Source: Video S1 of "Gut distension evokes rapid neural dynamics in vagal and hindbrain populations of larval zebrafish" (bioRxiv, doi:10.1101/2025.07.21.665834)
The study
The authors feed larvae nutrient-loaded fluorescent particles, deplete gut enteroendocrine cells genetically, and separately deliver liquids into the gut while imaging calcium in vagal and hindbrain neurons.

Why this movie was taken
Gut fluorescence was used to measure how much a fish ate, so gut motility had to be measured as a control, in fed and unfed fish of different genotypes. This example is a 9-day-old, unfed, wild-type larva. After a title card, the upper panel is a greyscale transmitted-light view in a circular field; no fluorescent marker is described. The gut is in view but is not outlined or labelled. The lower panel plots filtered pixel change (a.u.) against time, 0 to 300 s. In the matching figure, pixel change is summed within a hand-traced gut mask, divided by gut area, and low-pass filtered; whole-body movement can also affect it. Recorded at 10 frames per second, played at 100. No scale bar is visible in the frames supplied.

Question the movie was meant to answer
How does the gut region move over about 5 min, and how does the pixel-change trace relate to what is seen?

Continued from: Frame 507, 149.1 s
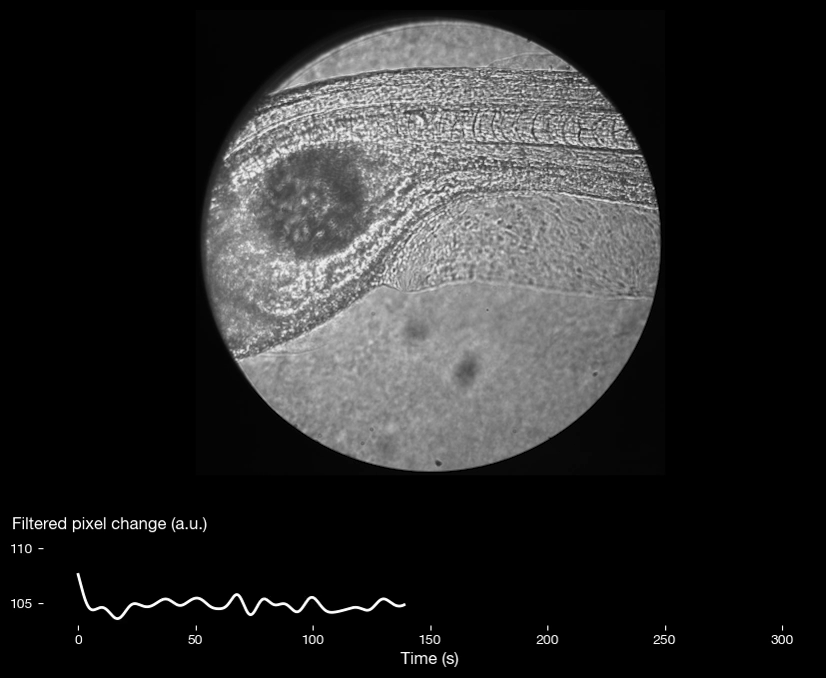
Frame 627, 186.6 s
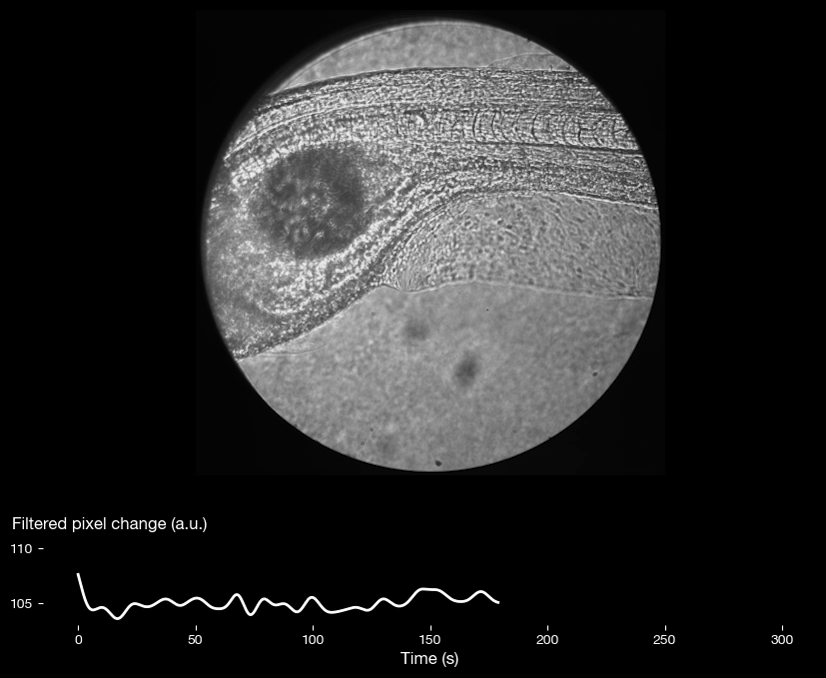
The oblique gut contracts twice, and a small trunk twitch comes just before the first. At about 146 s on the plot the trunk shifts slightly tailward and mostly recovers. At 147 to 149 s, with the trunk settled, the walls of the oblique gut close and tissue is displaced toward the bulb and toward the tail, about 48 s after the last strong contraction. At 158 to 160 s a second contraction narrows the gut farther tailward, near the bend, and by about 170 s a weak narrowing has appeared in the straight gut, as expected if it travels on.

Pixel change climbs to about 106.3, holds there from roughly 146 to 153 s, sinks to 105.2 near 163 s, peaks again at 106.1 near 171 s and falls back to about 105. The plateau therefore covers a real contraction plus a small body movement, merged by the filter. The second contraction leaves no separate peak, and the 171 s peak comes with only weak movement in the bulb and straight gut. A higher trace is thus not simply a stronger contraction.

The roughly 48 s spacing has now held for three intervals, which makes a pacemaker-driven rhythm in this segment likely, although the muscle's electrical activity is not recorded.

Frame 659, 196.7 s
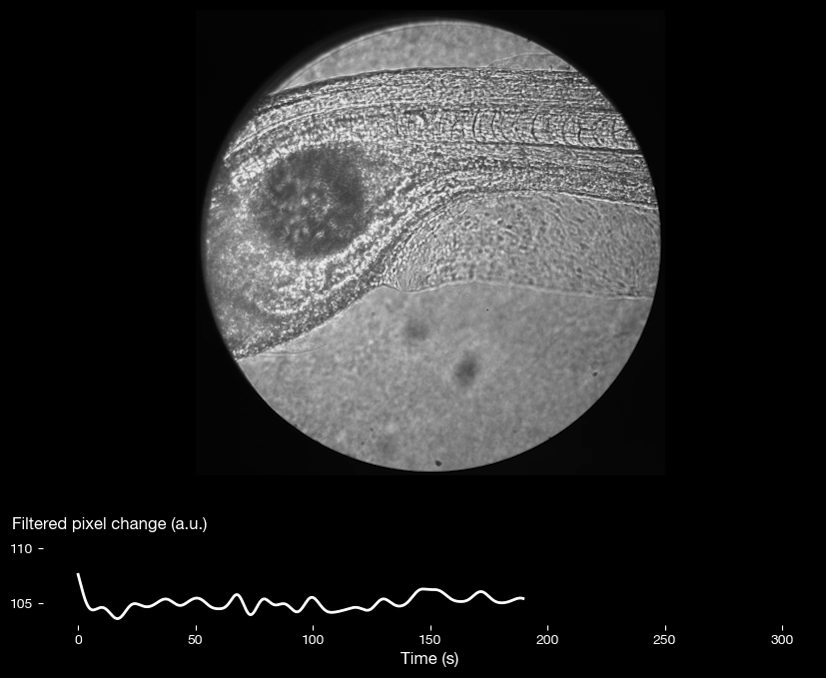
The gut makes a weaker contraction while the trunk stays still. At 183 to 185 s on the plot the walls of the upper oblique gut close slightly, and at 187 to 188 s they close nearer the bulb, so the narrowing moves headward as it did around 100 to 108 s. Over the same seconds the straight gut farther back shows a little wall movement, probably the tailward remainder of the contraction near 159 s. The notochord and fin fold do not shift, which rules out a twitch as the source.

Pixel change bottoms out near 105.1 at about 180 s, rises gently to about 105.5 near 188 s, then just begins to flatten or turn down. Here the crest coincides with real wall movement, though a small contraction and small drifts of the baseline would look alike in the trace alone.

This contraction comes between the stronger ones, so the roughly 48 s spacing describes only the larger events. Weaker contractions may start from other places along the oblique gut, each with its own timing.

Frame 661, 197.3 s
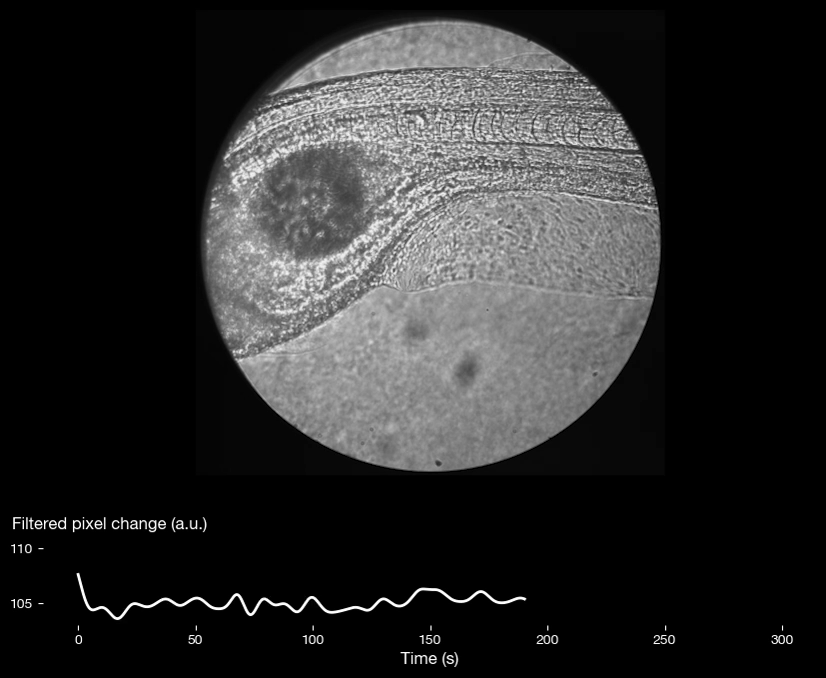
The trunk gives another very small twitch in this half second, and the gut does not contract. Trunk muscle, notochord and the straight gut beneath them shift slightly tailward together, while the walls of the oblique gut keep their distance from each other. The straight gut is therefore being carried by the body and not moving by its own muscle. The shift resembles the one near 146 s on the plot and is far smaller than the twitch near 68 s.

Pixel change slips only from its weak crest of about 105.5 to roughly 105.4 near 190 s. A twitch this small hardly marks the smoothed trace, whereas the contraction just before it lies close to the crest. The trace cannot tell the two apart without looking at the notochord, because both move tissue within the gut region.

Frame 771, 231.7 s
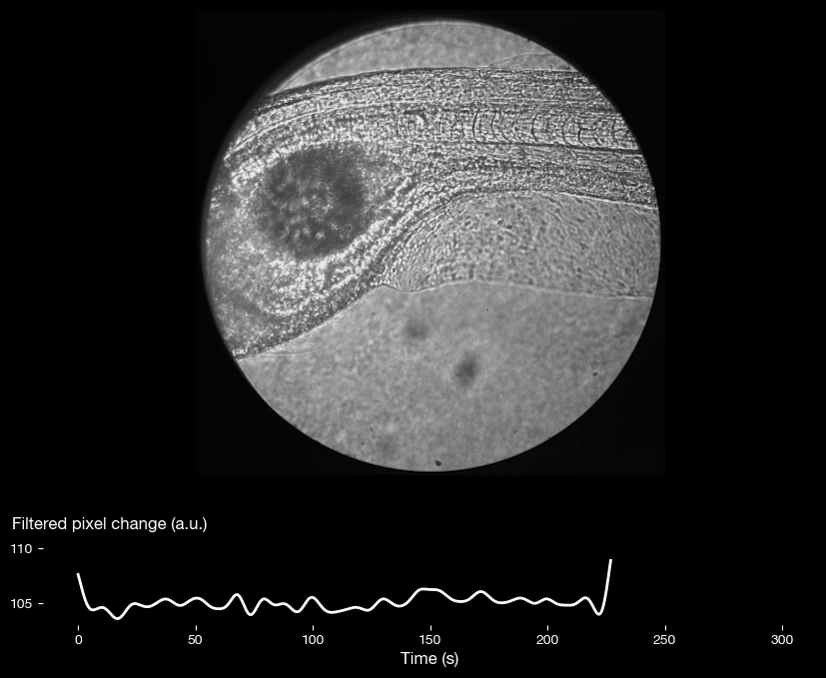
The gut makes a strong contraction midway through this interval, but nothing in the fish accounts for the surge at its end. At 198 to 201 s on the plot the walls close first near the bulb and then in the upper oblique gut, about 50 s after the contraction at 147 to 149 s. The notochord and fin fold stay still. Wall movement appears farther along, in the straight gut, by about 214 to 218 s, as in earlier tailward waves. The bulb shifts briefly at 214 to 216 s, and the upper oblique gut moves weakly near 223 s.

Pixel change has a bump of only about 105.4 near 199 s, so one of the clearest contractions is barely distinguished from its surroundings. It bumps again near 216 s, drops to 104.0 near 221 s, then surges to about 109 by 227 s, well above any earlier peak. Over those last 3 s neither gut walls, trunk nor swim bladder moves noticeably. The surge therefore cannot be a gut contraction or body movement that has already happened. A filter run both ways through the record would spread an abrupt event backward in time, so a jerk may be about to appear, and the preceding dip is probably ringing and not muscle rest.

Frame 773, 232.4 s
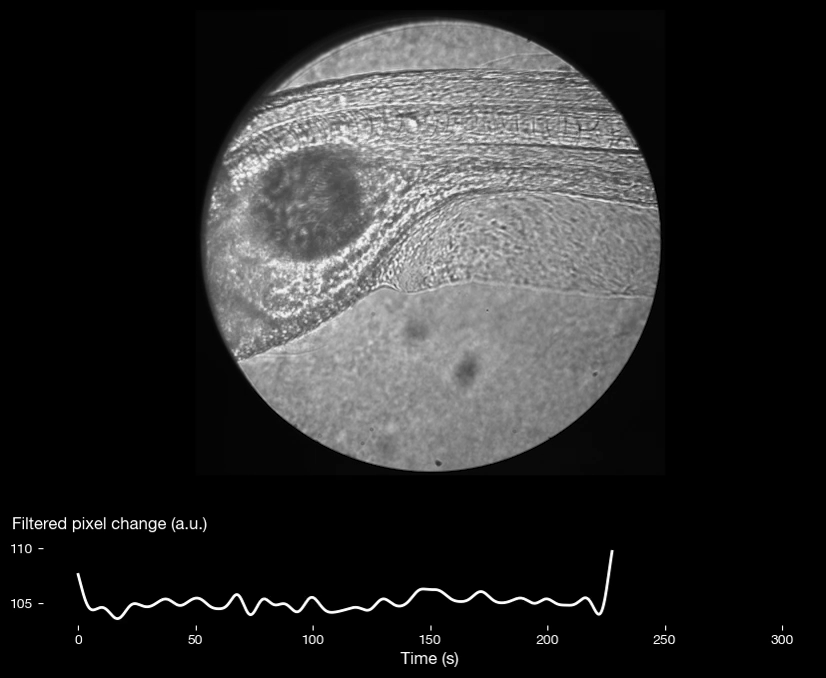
The larva's whole body moves here, so the surge is driven mainly by trunk muscle and not by a gut contraction. Within 0.7 s the notochord's cross-striations change from bold arcs to faint, finer lines, a bright spot beside it shifts toward the head, and the swim bladder shifts with a crisper edge. The ventral notch where body meets fin fold also changes shape. Tissues far from the gut changing together fits a twitch that rolls or tilts the fish, bringing different depths into focus. The oblique gut looks sharper and its folds are rearranged, but this accompanies the body movement, and no separate constriction can be followed.

Pixel change reaches nearly 110 at about 228 s on the plot. The displacement comes after most of the climb, and the fish was still during it, so the filter has probably spread an abrupt event backward in time. The peak thus begins several seconds before its cause. A gut contraction could accompany or follow the twitch, but this peak cannot measure it.

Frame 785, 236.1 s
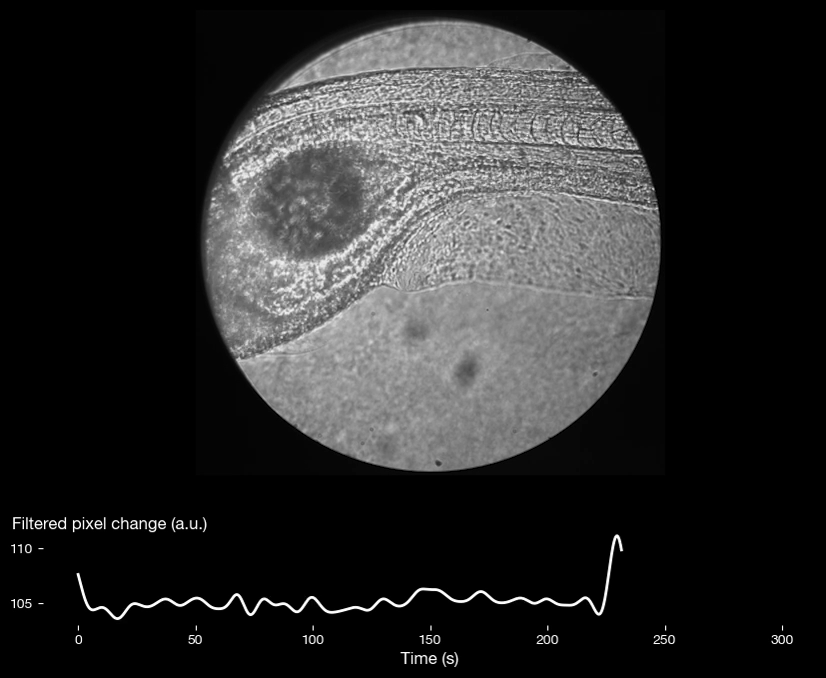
The larva twitches a second time. It first moves back toward its earlier pose within about 1.3 s, the notochord's bold arcs reappearing, and lies nearly still for about 1 s. Then, near 231 s on the plot, the trunk, notochord, fin fold and gut jump again, less strongly, the arcs fade briefly, and the body largely recovers by 232 s. Two brief bouts of trunk muscle activity about 3 s apart are what a restrained larva makes when it struggles or attempts to swim. The return is incomplete: the body rests slightly nearer the head, and the swim bladder mottling, probably overlying pigment cells, differs from before.

The folds of the bulb and the oblique gut jump with the body each time, and no separate constriction can be followed. Pixel change crests near 111 at about 229 s, between the two twitches, and has fallen to just under 110. Low-pass filtering has therefore merged two short events into one broad peak. It reports trunk muscle and shouldn't be counted as a gut contraction, although a smaller one could be hidden beneath it.

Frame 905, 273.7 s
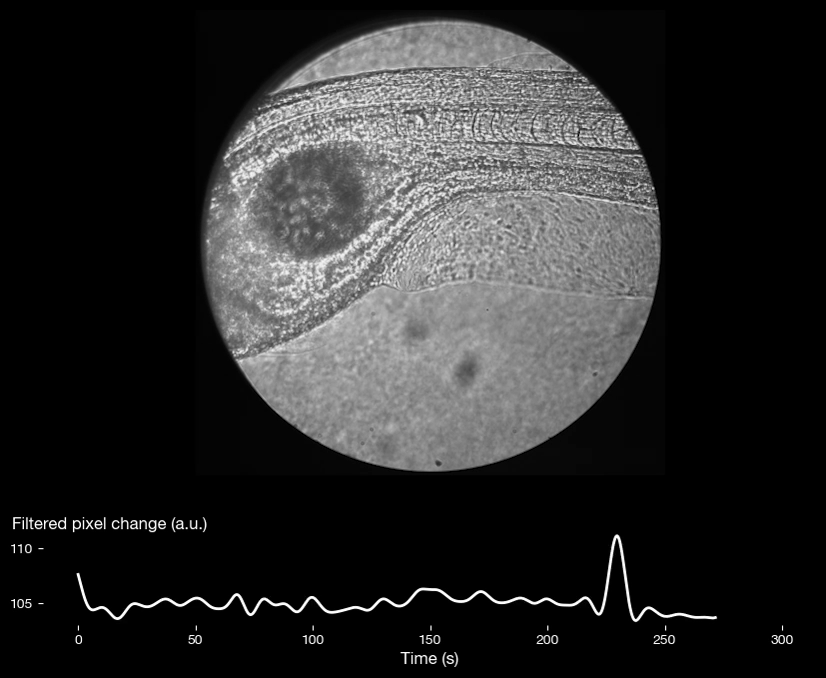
The larva comes to rest after its twitches, and its gut goes on contracting. At 233 to 235 s on the plot the oblique gut narrows toward the bulb. At 243 to 245 s the walls of the upper oblique gut close, and the narrowing moves headward by 248 s, about 45 s after the strong contraction at 198 to 201 s, so the twitches did not obviously reset or stop the rhythm. By 254 s wall movement has reached the start of the straight gut, and the oblique gut then stays quiet apart from a faint contraction near 267 s. The notochord and fin fold are still throughout.

Pixel change falls from just under 110 to about 103.5 near 237 s, makes a small bump to 104.6 near 243 s, then stays almost flat near 103.7 from about 260 to 272 s. Dips about 8 s and bumps about 13 s either side of the 229 s peak are nearly symmetric, so ringing of the filter probably shapes them, and the 243 s bump also coincides with a real contraction. The low trace just after the twitches is therefore not evidence that the gut was inhibited. The flat stretch from 260 s does match the quieter part of the cycle.

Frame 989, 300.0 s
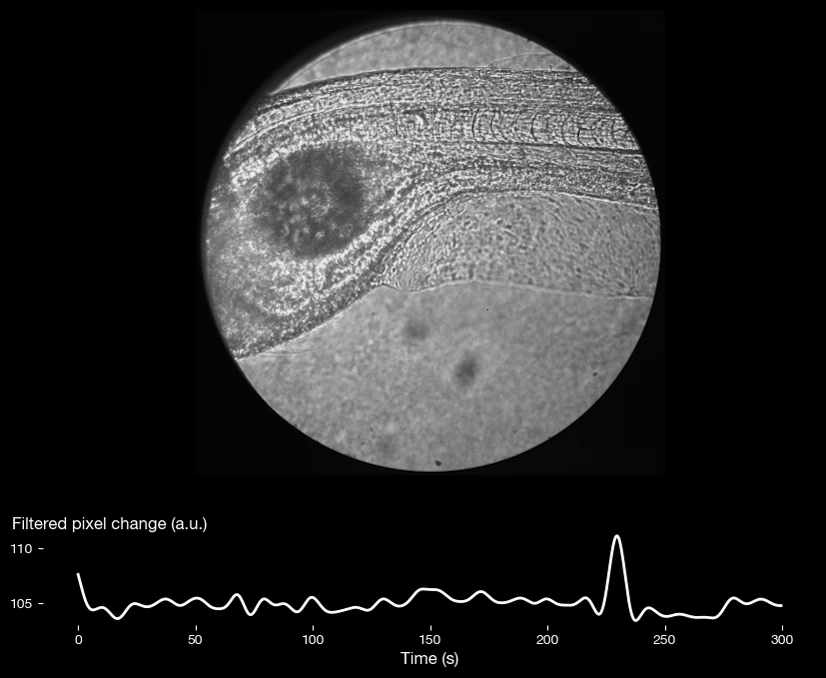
The gut becomes active again, with a series of contractions and no trunk twitch. At 279 to 280 s on the plot the oblique gut narrows, and the narrowing moves headward toward the bulb, closing most strongly near 285 s. At 290 to 296 s the upper oblique gut contracts and this narrowing too runs headward, about 48 s after the contraction at 243 to 245 s. The notochord and fin fold stay in register. Pixel change stays near 103.7 until about 272 s, climbs to 105.5 by 279 s, dips to 105.0 near 285 s, bumps again near 291 s and ends at about 104.8. The two bumps match the onset of two contractions, yet the strong narrowing near the bulb falls in the dip between them.

Over 5 minutes the unfed gut thus keeps a slow rhythm: strong contractions of the upper oblique gut near 4, 54, 100, 148, 200, 244 and 292 s, with weaker ones between. They often run headward within the oblique gut, while weaker movement passes tailward along the straight gut. A pacemaker such as interstitial cells of Cajal, with enteric neurons, would explain this, although neither is imaged. The trace detects this activity only partly, and its largest peak reports body movement.

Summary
The larval gut is an epithelial tube wrapped in smooth muscle. From other work, interstitial cells of Cajal pace this muscle and enteric neurons coordinate it, so mixing and transport continue without food. In this unfed larva the upper oblique gut, behind the swim bladder, contracts strongly about every 45 to 50 s, near 4, 54, 100, 148, 200, 244 and 292 s on the plot's clock, with weaker contractions between. The walls close by only a few percent of the gut's width while the notochord stays still. The narrowing often runs headward through the oblique gut, and weaker wall movement creeps tailward along the straight gut, roughly one gut width every 6 to 8 s.

Trunk muscle also moves the gut. The body twitches near 68 s, twice between 228 and 232 s, and very slightly near 99, 146 and 190 s.

Pixel change fell from about 107.7 to 104.4 by 6 s, partly a likely filter start-up effect, then mostly stayed between 103.6 and 106.3 and crested near 111 at 229 s.

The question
The movie answers this. The gut region moves in three ways: local contractions about once every 45 to 50 s, slow tailward spread along the straight gut, and whole-body twitches. Headward and tailward waves of this kind are known in fed and unfed zebrafish larvae of similar age from other work [PMC5130169, PMC7859111].

The trace relates to these loosely. Several bumps, near 51, 99, 147, 199, 243 and 291 s, lie close to strong contractions, but others do not, and strong contractions near 159 and 285 s have no peak of their own. The peaks near 68 and 229 s mainly report twitches: in the frames at 232.4 and 236.1 s notochord, swim bladder and gut change together. At 231.7 s the trace was already climbing to 109 although nothing had moved, so the filter spreads events backward in time. The authors' use of the median, because of twitches, limits this problem. The trace measures motion in the gut region, not wave direction or transport. One fish cannot show whether feeding or genotype alters motility.

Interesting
1. Contractions in the oblique gut often run headward while the straight gut carries movement tailward, clearest from 99 to 135 s. I am fairly confident of both directions. The region behind the swim bladder may be the bulb-intestine junction, where churning and propulsion separate. Calcium imaging of smooth muscle with fluorescent particles in the gut would show whether one pacemaker site starts both.

2. The rhythm continued after the twitches: contractions came near 234 and 244 s. This argues against lasting inhibition of the gut by arousal, although the low trace suggested a pause. Confidence is moderate, from one fish. Many twitches could be compared using gut movement corrected for notochord motion.

3. The mottling over the swim bladder differs between 20.0, 110.9, 197.3 and 300.0 s. Abrupt rearrangements accompany the twitches near 68 and 228 s, so a slight change of pose is the likeliest main cause. Slower changes between them could be shifting overlying tissue or pigment cells. Labelling pigment cells and bladder wall and imaging in three dimensions would separate these.

